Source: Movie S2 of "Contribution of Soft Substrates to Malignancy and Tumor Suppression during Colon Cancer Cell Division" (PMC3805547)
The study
The authors culture human SW480 colorectal adenocarcinoma cells on glass or on polyelectrolyte multilayer films of different stiffness (apparent Young's moduli of about 0, 20 and 50 kPa, called E0, E20 and E50) and follow their behaviour during mitosis.

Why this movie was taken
It is one of a set of live recordings, one per substrate; by its caption this one is E50, the stiffest of the three films but still soft compared with glass. The substrate is not labelled in the frames. Mitotic cells were collected by mechanical shake-off after 20 min in Hoechst (DNA stain) and replated on the film. Left panel: phase contrast. Right panel: the same field in fluorescence, Hoechst-stained DNA in white. Images were taken every 5 min for 2 h 30 with a 40x objective; the printed clock starts at 00:00 h and reads 02:25 h in the last usable frame. No scale bar is visible.

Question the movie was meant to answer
What happens to a mitotic cell and its DNA over this period on this substrate?

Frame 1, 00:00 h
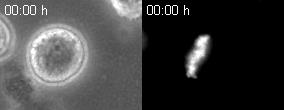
This SW480 colorectal cancer cell is in metaphase, or very close to it: its Hoechst-stained chromosomes are condensed and gathered into a compact bar across the middle of the cell, the edge-on view of a metaphase plate. Short stubs at one end of the bar are probably chromosome arms splaying outward, and the slightly uneven outline leaves room for late prometaphase. The cell body is a near-perfect sphere, as expected when a mitotic cell stiffens its actomyosin cortex, raises its internal pressure and gives up most of its adhesions; shake-off selects for this state, so the roundness says little yet about the film.

The spindle is unlabelled, but the plate's orientation implies poles on either side of it, with an axis roughly parallel to the substrate. Normally, once every kinetochore is properly attached, the spindle checkpoint is satisfied, APC/C triggers cohesin cleavage by separase, and sister chromatids part. A contractile ring then divides the cell, and the daughters re-adhere and spread.

The experiment asks whether a cell replated on this film, E50 by its caption, completes that sequence with evenly segregated DNA. Delay, lagging or lost chromosomes, or failed cytokinesis would be the warning signs; none can be judged from one frame.

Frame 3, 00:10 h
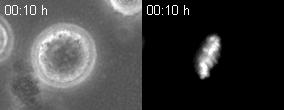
The cell is still held before anaphase: its sister chromatids have not separated, and the Hoechst-stained DNA remains a single plate at nearly the same tilt. By 00:10 the plate looks somewhat broader and more ragged, with blunt projections along its sides. These are probably chromosome arms, with kinetochore microtubules making small adjustments to chromosome position. A slight roll of the plate, or the focus shift suggested by the altered cell rim, could give the same look, so the broadening is not evidence of early segregation.

The most likely state is metaphase with cohesin still intact, either because the spindle checkpoint is waiting for a last attachment or because APC/C has not yet degraded enough securin and cyclin B. Ten minutes here is not a delay in itself, since metaphase began before recording.

The cell stays round, with no elongation or furrow. It shifts slightly relative to its neighbours, which fits weak attachment after replating but does not prove it.

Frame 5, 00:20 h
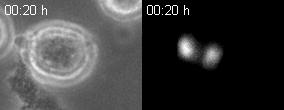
The cell has entered anaphase: its sister chromatids have parted, and the Hoechst-stained DNA now forms two masses. At 00:15 it was still one plate, shorter, thicker and turned more upright, either from spindle rotation or the first, unresolved separation. The visible split therefore came within the next 5 min. Such an abrupt, collective separation fits checkpoint release, with APC/C freeing separase to cut cohesin, so the earlier wait was not an arrest.

The masses lie roughly across the former plate, as the inferred spindle axis predicted, and the cell body has lengthened the same way. Spindle elongation and polar cortical relaxation probably contribute. A small bulge at one pole, beside the neighbouring cell, may be a bleb venting pressure. No furrow is visible yet.

Both masses are blurred, so their unequal brightness probably reflects different depths and does not show unequal segregation. The faint signal between them could be blur or trailing chromatin.

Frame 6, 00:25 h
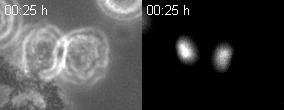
The cell has gone from anaphase to deep cytokinesis in 5 min: a cleavage furrow now splits its body into two rounded daughters of similar size, each holding one DNA mass. The cut lies between the separated chromatids, where the spindle midzone would normally position it by activating RhoA and, through it, an actomyosin ring. Neither is labelled here, but such fast ingression fits strong ring contraction. The daughters still press together, and a thin midbody bridge probably joins them, since abscission usually comes much later.

The DNA masses have moved further apart, mainly through outward displacement of the daughter facing open space, as spindle elongation and furrowing lengthened the cell. The other side may be held by its neighbour, or the whole cell may have shifted. The gap between the masses is now dark, so the earlier faint signal was blur or chromatin that has since cleared; no bridge or lagging chromosome is detectable. The DNA remains compact, consistent with late anaphase or early telophase.

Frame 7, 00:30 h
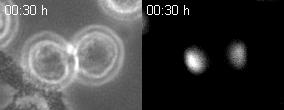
The two daughters are completing the shape change of cytokinesis: each has rounded into a smooth sphere, and they now meet at a narrower waist than 5 min ago. The irregular, ruffled outlines of 00:25 have gone, as expected when the contractile ring has finished most of its work and cortical tension evens out around each daughter. A bright spot at the waist may be a small bleb or bridge material, but the phase halo where two curved rims meet could also produce it. Abscission cannot be judged.

The DNA masses are slightly further apart, each near the middle of its daughter, with nothing visible between them. They remain compact, fitting telophase before obvious decondensation. The outer mass has dimmed, more likely from focus than DNA loss.

The pair has turned and shifted while nearby cells stayed put. Both daughters moved, which weakens my earlier idea that a neighbour held one of them. Adhesion is probably still weak, and neither daughter is spreading yet.

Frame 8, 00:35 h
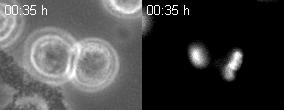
The daughters are still in telophase and have pressed back together: their facing surfaces now meet along a broader, flattened contact, and both cell bodies and DNA masses sit closer than at 00:30. Relaxing cortical tension and cell-cell adhesion could draw them together, with a midbody probably still linking them. The pair has also turned again, so part of this may be a change in viewing angle. A failing furrow is unlikely, since a boundary still separates the two bodies.

The outer daughter's DNA has changed from a dim oval to a bright, sharp rod, most likely a compact chromatin disc that has rolled edge-on and into focus. This supports the earlier reading that its dimming was not DNA loss, and it shows that this chromatin has not visibly decondensed. The rod's fainter end probably lies at another depth.

A very faint haze on its inner side could be blur or a little trailing chromatin; no continuous bridge is visible. Neither daughter is spreading.

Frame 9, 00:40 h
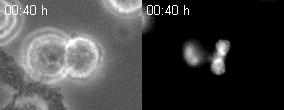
The daughters remain separate bodies, but the outer one is probably starting to rebuild its nucleus, and unevenly. Its compact rod of DNA has become two broad, textured lobes joined by a narrow waist. Swelling of the lobes fits early chromatin decondensation as a nuclear envelope re-forms, though sharper focus and a further roll of the chromatin disc could contribute. An edge-on, ring-shaped telophase mass could also look two-lobed, so this is not yet a split nucleus.

The faint haze seen at 00:35 is now stronger and reaches from that waist toward the sister's DNA. Its persistence makes trailing chromatin or a thin bridge more plausible than I had allowed, but blur from closer masses could still explain it.

The outer daughter has been drawn closer to its sister, and its sharper, smaller outline suggests a change in height. The sister's DNA is dimmer and blurred, probably lying out of focus. The dividing boundary persists, so cytokinesis has not visibly regressed, and neither daughter is clearly spreading.

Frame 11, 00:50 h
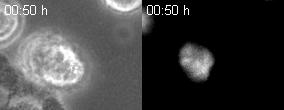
The daughters have most likely moved into overlap, one partly over the other: they now look like one shorter oval body, and their Hoechst-stained DNA forms one broad, lumpy mass. The approach was gradual. The two DNA masses had closed to about half their 00:30 spacing by 00:45, when clefts still marked both ends of the division plane. Since 00:40 the outer daughter has had the sharper, brighter rim, and at 00:50 its bright arc lies against the faint concentric fringes of its sister, as expected for two rounded bodies at different heights.

No boundary can be followed across the middle at 00:50, so furrow regression into a binucleate cell is not excluded; the bridge is probably still open this soon after furrowing. In human fibroblasts a furrow can regress early in ingression but resists doing so once late stages are reached (PMC5823655), and this furrow was already deep at 00:25. Chromatin left in the division plane could destabilise it, and the outer DNA did show a small projection toward its sister at 00:45, but that cause is a guess.

The shallow notch and lobes leave two adjacent or overlapping nuclei possible. The softer, wider chromatin fits decondensation, or defocus; re-separation would argue against fusion.

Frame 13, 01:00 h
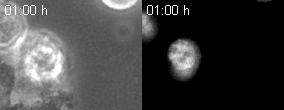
The daughters now look stacked, one largely above the other, instead of merged. The Hoechst signal shows a sharply textured nucleus overlying a dimmer, blurred mass that extends beyond it on two sides, as expected for two nuclei at different depths. In phase contrast, a bright ring sits inside a larger, fainter outline, which fits one rounded body over another. This carries further the overlap suspected at 00:50. Still, a binucleate cell with stacked nuclei could look similar, so the daughters must separate again to settle it.

The sharper nucleus is probably returning to interphase: by 01:00 its chromatin is a broad, patchy network with darker holes. These may be reforming nucleoli or gaps between still-condensed chromosomes, and better focus contributes to the detail.

The pair's footprint has become shorter and rounder, and it now touches the neighbouring cell. Such tumbling suggests that the daughters hold each other, perhaps through a midbody or cell-cell adhesion, more firmly than they hold the film. Neither is clearly spreading.

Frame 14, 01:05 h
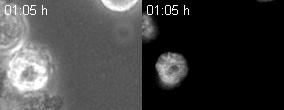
The daughters are still held together as one rounded body, and they have probably rolled further so that one nucleus almost covers the other. The dim mass that flanked the sharp nucleus on two sides at 01:00 has shrunk mainly to a faint fringe at one end. In phase contrast, the bright ring still lies off-centre within a fainter outline, which favours two stacked bodies, but a single binucleate cell is not excluded.

The sharp nucleus now shows chromatin strands radiating around one central dark hole. This could be the rosette of a telophase chromatin disc seen from its pole, or a nucleolus re-forming as the nucleus expands. If it is a rosette, decondensation is less advanced than I suggested at 01:00.

The whole pair has moved by about a third of its width in 5 min while the adjacent cell barely shifted. This supports weak grip on the film, with passive drift or a pull from neighbouring cells as possible causes. Neither daughter is spreading.

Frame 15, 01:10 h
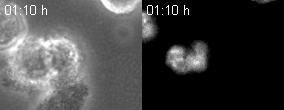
The two daughters have come apart from their stacked arrangement and now sit side by side, which is the re-separation needed to argue against furrow regression. Phase contrast shows two rounded bodies with an uneven bright ridge between them, and each contains a Hoechst-stained nucleus. A binucleate cell turned sideways could also show paired nuclei, but the ridge and the notch at its end favour two cells. Abscission still cannot be judged.

The pair probably unrolled on the film within 5 min. Unstained granular material beside it moved the same way, so drag or a shared pull may have helped. The strong phase halo has weakened and the combined footprint is larger, perhaps the first flattening, though unstacking alone would enlarge it.

The nucleus nearer the neighbouring cell is round and patchy, fitting ongoing decondensation. Its sister is bent or two-lobed, from a tilted chromatin disc or a misshapen nucleus. The DNA masses meet at one side, so overlap or a short bridge remains possible.

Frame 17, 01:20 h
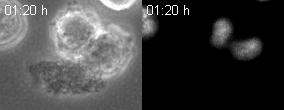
The daughters are now clearly two cells, each with its own nucleus, so furrow regression has become very unlikely: the DNA masses that touched at 01:10 are separated by a mostly dark gap, and a distinct boundary runs between the bodies. The nuclei are similar in size, arguing against gross missegregation. A faint haze where their ends approach could be blur or a very thin bridge, but the broad DNA contact at 01:10 was probably mainly overlap.

The pair has left the neighbouring cell, moving by about a cell diameter and turning. The 01:15 image is an exact repeat of 01:10, so the move's timing within these 10 min is unknown. The granular material travelled too, favouring passive drift or rolling over active migration on a weakly gripped film. The daughters stayed together, probably through cell-cell adhesion or a remaining midbody.

Both nuclei look smoother and oval, fitting continued decondensation, though defocus contributes. One daughter's broader, fainter rim may be early flattening; its sister remains round.

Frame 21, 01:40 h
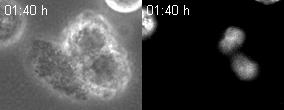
The daughters have stayed two cells and are probably beginning to settle onto the film, but with little real spreading. Their smooth, bright rims have become uneven, and each nucleus now sits inside a wider band of granular cytoplasm. Small ring-like bulges at one daughter's edge at 01:25 to 01:30 may be post-mitotic blebs or vacuoles; they were gone by 01:35. Focus also shifts, and no clear lamella has formed.

The pair has turned gradually by about 30°, carrying the granular material with it, while the nuclei kept nearly the same spacing. This near-rigid rotation fits cells adhering to each other and to that material, perhaps a dead-cell remnant, better than daughters migrating apart.

One nucleus has developed a notch that leaves two lobes, from tilt or uneven nuclear reassembly. Its sister has rounded, but a faint taper keeps pointing toward the lobed nucleus as the pair turns. A thin chromatin bridge is therefore still possible, as is an out-of-focus nuclear tip.

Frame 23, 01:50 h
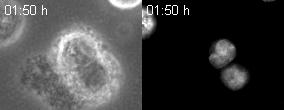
The daughters' nuclei are probably continuing toward interphase. Both now look rounder and better defined, and their Hoechst-stained chromatin is patchy, with small dark areas in the unlobed nucleus that could be re-forming nucleoli; sharper focus contributes. The taper that pointed toward the lobed nucleus has disappeared and a narrow dark gap separates the two, so the chromatin bridge I kept open at 01:40 now looks unlikely. The lobed nucleus keeps its cleft, but a faint crescent of DNA outside it suggests a folded or uneven nucleus rather than two separate ones.

The nuclei have moved about 10% closer, and since 01:45 one bright oval has enclosed both, with the boundary between the daughters hard to follow. Tight cell-cell adhesion or overlap could explain this, and a notch remains on one side, but late furrow regression is less firmly excluded than I wrote at 01:20.

The pair and its granular material drifted together, away from the nearest neighbour, whose own position changed little. The granular rim has widened and blurred without forming a clear lamella, so film spreading remains unproven.

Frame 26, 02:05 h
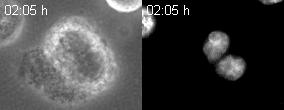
The two nuclei remain separate, but whether they still lie in two cells is less certain than before. The notch seen at 01:50 has smoothed away by 02:05, and one broad, granular oval encloses both nuclei with no boundary I can follow between them. Late furrow regression, giving a binucleate cell, is now a serious alternative to two daughters pressed tightly together; overlap or lost phase contrast could hide an intact membrane.

The lobed nucleus has kept its cleft while becoming longer, with a bright Hoechst band along it. A folded nucleus with two layers of chromatin would explain this, although locally denser DNA is possible. Its taper toward the sister has returned, but the gap stays mostly dark, so a bridge is not shown. The sister nucleus has become a wider, patchy oval, from tilt or reshaping.

The 01:55 image repeats 01:50, so these changes are only timed from 02:00 onward. The nuclei turned slightly with little change in spacing. The fainter, more even rim could mean some flattening, but no lamella marks real spreading.

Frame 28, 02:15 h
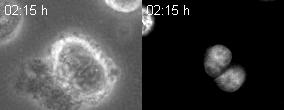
The two nuclei are now pressed against each other inside one rounded outline, but whether they share one cytoplasm cannot be told. At 02:10 phase contrast resolves curved lines that follow the nuclear outlines, and at 02:15 one rim of granular cytoplasm still surrounds both, with no boundary I can trace out to the cell edge. That would fit late furrow regression into a binucleate cell. Two tightly apposed daughters fit equally well: their membranes may be hidden in the line between the nuclei, and the same loss of a visible boundary at 00:50 was followed by two distinct bodies at 01:20. Other work warns that two close nuclei can be divided but adhering cells, and that furrows resist regression once late in ingression (PMC5823655).

The nuclei have flattened along their shared face, probably by mutual crowding as the bodies compact together. A thin dark gap persists in the Hoechst signal, so their DNA has not visibly fused.

The lobed nucleus kept its cleft at 02:10 but is a nearly smooth oval by 02:15, fitting an unfolding envelope or a roll. Its chromatin is patchy, and small inclusions may be nucleoli, consistent with interphase. The pair shifted mainly after 02:10 with its granular material, still without a clear lamella.

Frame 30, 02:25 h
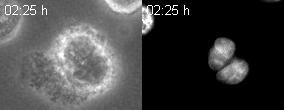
The paired nuclei end the recording pressed together inside one rounded outline, either as two tightly apposed daughters or as one binucleate cell. By 02:25 a broader, more even rim of granular cytoplasm encircles both nuclei, and I can trace no boundary to the cell edge; without a membrane label this cannot show that they share cytoplasm. Two distinct bodies were visible an hour earlier, about an hour after deep furrowing, which makes close adhesion of completed or bridge-linked daughters at least as likely as late regression. The nuclei stay flattened against each other, with a thin dark gap showing that their DNA has not visibly merged. Their total Hoechst signals are nearly equal, which argues against gross missegregation.

The lobed nucleus regained its cleft after 02:20: a brighter lobe now appears to overlap a dimmer one. The smoother outline at 02:15 was therefore probably a roll, not lasting unfolding. A persistent fold from uneven envelope reassembly is likely, though two overlapping nuclear fragments would look similar. Patchy chromatin in both nuclei fits early interphase.

The pair has rounded its footprint without extending a clear lamella. Chromosomes separated promptly here; complete abscission and spreading remain unproven. Weak adhesion to the film could contribute, but one cell cannot show that.

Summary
A mitotic cell aligns its chromosomes, cuts cohesin so that sister chromatids part, and closes a contractile ring between them; the daughters then rebuild nuclei and normally re-adhere. This SW480 cell began round, with a metaphase plate (00:00 to about 00:15). Its chromatids had separated by 00:20, a deep furrow had formed by 00:25, and two spherical daughters met at a narrow waist by 00:30. The daughters then came back together instead of moving apart. They pressed together from 00:35 and looked like one body by 00:50, probably because one had rolled over the other, since two nuclei were stacked at 01:00 and side by side at 01:10. From 01:20 to 01:40 two bodies were distinct. After 01:40 the boundary between them faded and the nuclei moved about a quarter closer, until by 02:25 two abutting nuclei sat inside one rim of granular cytoplasm. Their chromatin had become broader and patchy, consistent with return to interphase. The pair became somewhat broader and less bright-rimmed, but no clear lamella formed.

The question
The movie answers partly. The DNA fate is fairly clear: one plate (00:00) became two compact masses (00:20 to 00:30) and then two nuclei of similar size and nearly equal Hoechst signal (01:20 to 02:25). Gross missegregation is unlikely, but small chromosome losses or a thin bridge could be missed. The cell's fate is left open. Furrowing was strong, and two bodies were still visible about an hour later, so tightly apposed daughters are at least as likely at 02:25 as a binucleate cell after late furrow regression. The boundary also vanished at 00:50 and came back, so its loss is a poor guide. Two close nuclei can be divided but interacting cells, and fibroblast furrows resist regression once late in ingression (PMC5823655). In the companion recordings, the daughters on glass, in two E20 films and in another E50 film could still be told apart as two bodies at the end, while the E0 cell did not enter anaphase. Single cells cannot show that the film caused these differences.

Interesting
1. The daughters re-approached after deep furrowing, twice. Weak adhesion may have deprived them of the traction that helps separate daughters, or they may simply stick to each other. Sure of the approach, unsure of regression or cause. Test: a membrane marker plus tubulin and anillin, septin or Cep55, with photoactivated cytoplasmic GFP to detect sharing, comparing films with and without added fibronectin.

2. One nucleus was notched or two-lobed at 01:40 and 02:25, while its sister was smoother. The envelope may have re-formed around an unevenly gathered or curved chromatin disc, perhaps after a trailing chromosome (haze at 00:35 to 00:45). Notched or bent nuclei also appear in another E50 film and in an E20 film, both of which showed DNA between the separating masses earlier. Fairly sure of the cleft; low confidence in the cause. Test: confocal stacks with H2B, lamin and centromere markers, looking for bridges and fragments.

3. The pair tumbled and drifted together with adjacent granular material. It may be a dead-cell remnant or loosened film that tethers them and moves them passively. Fairly sure of the shared motion, unsure of the material's identity. Test: a fluorescent film, a death dye and paxillin imaging.

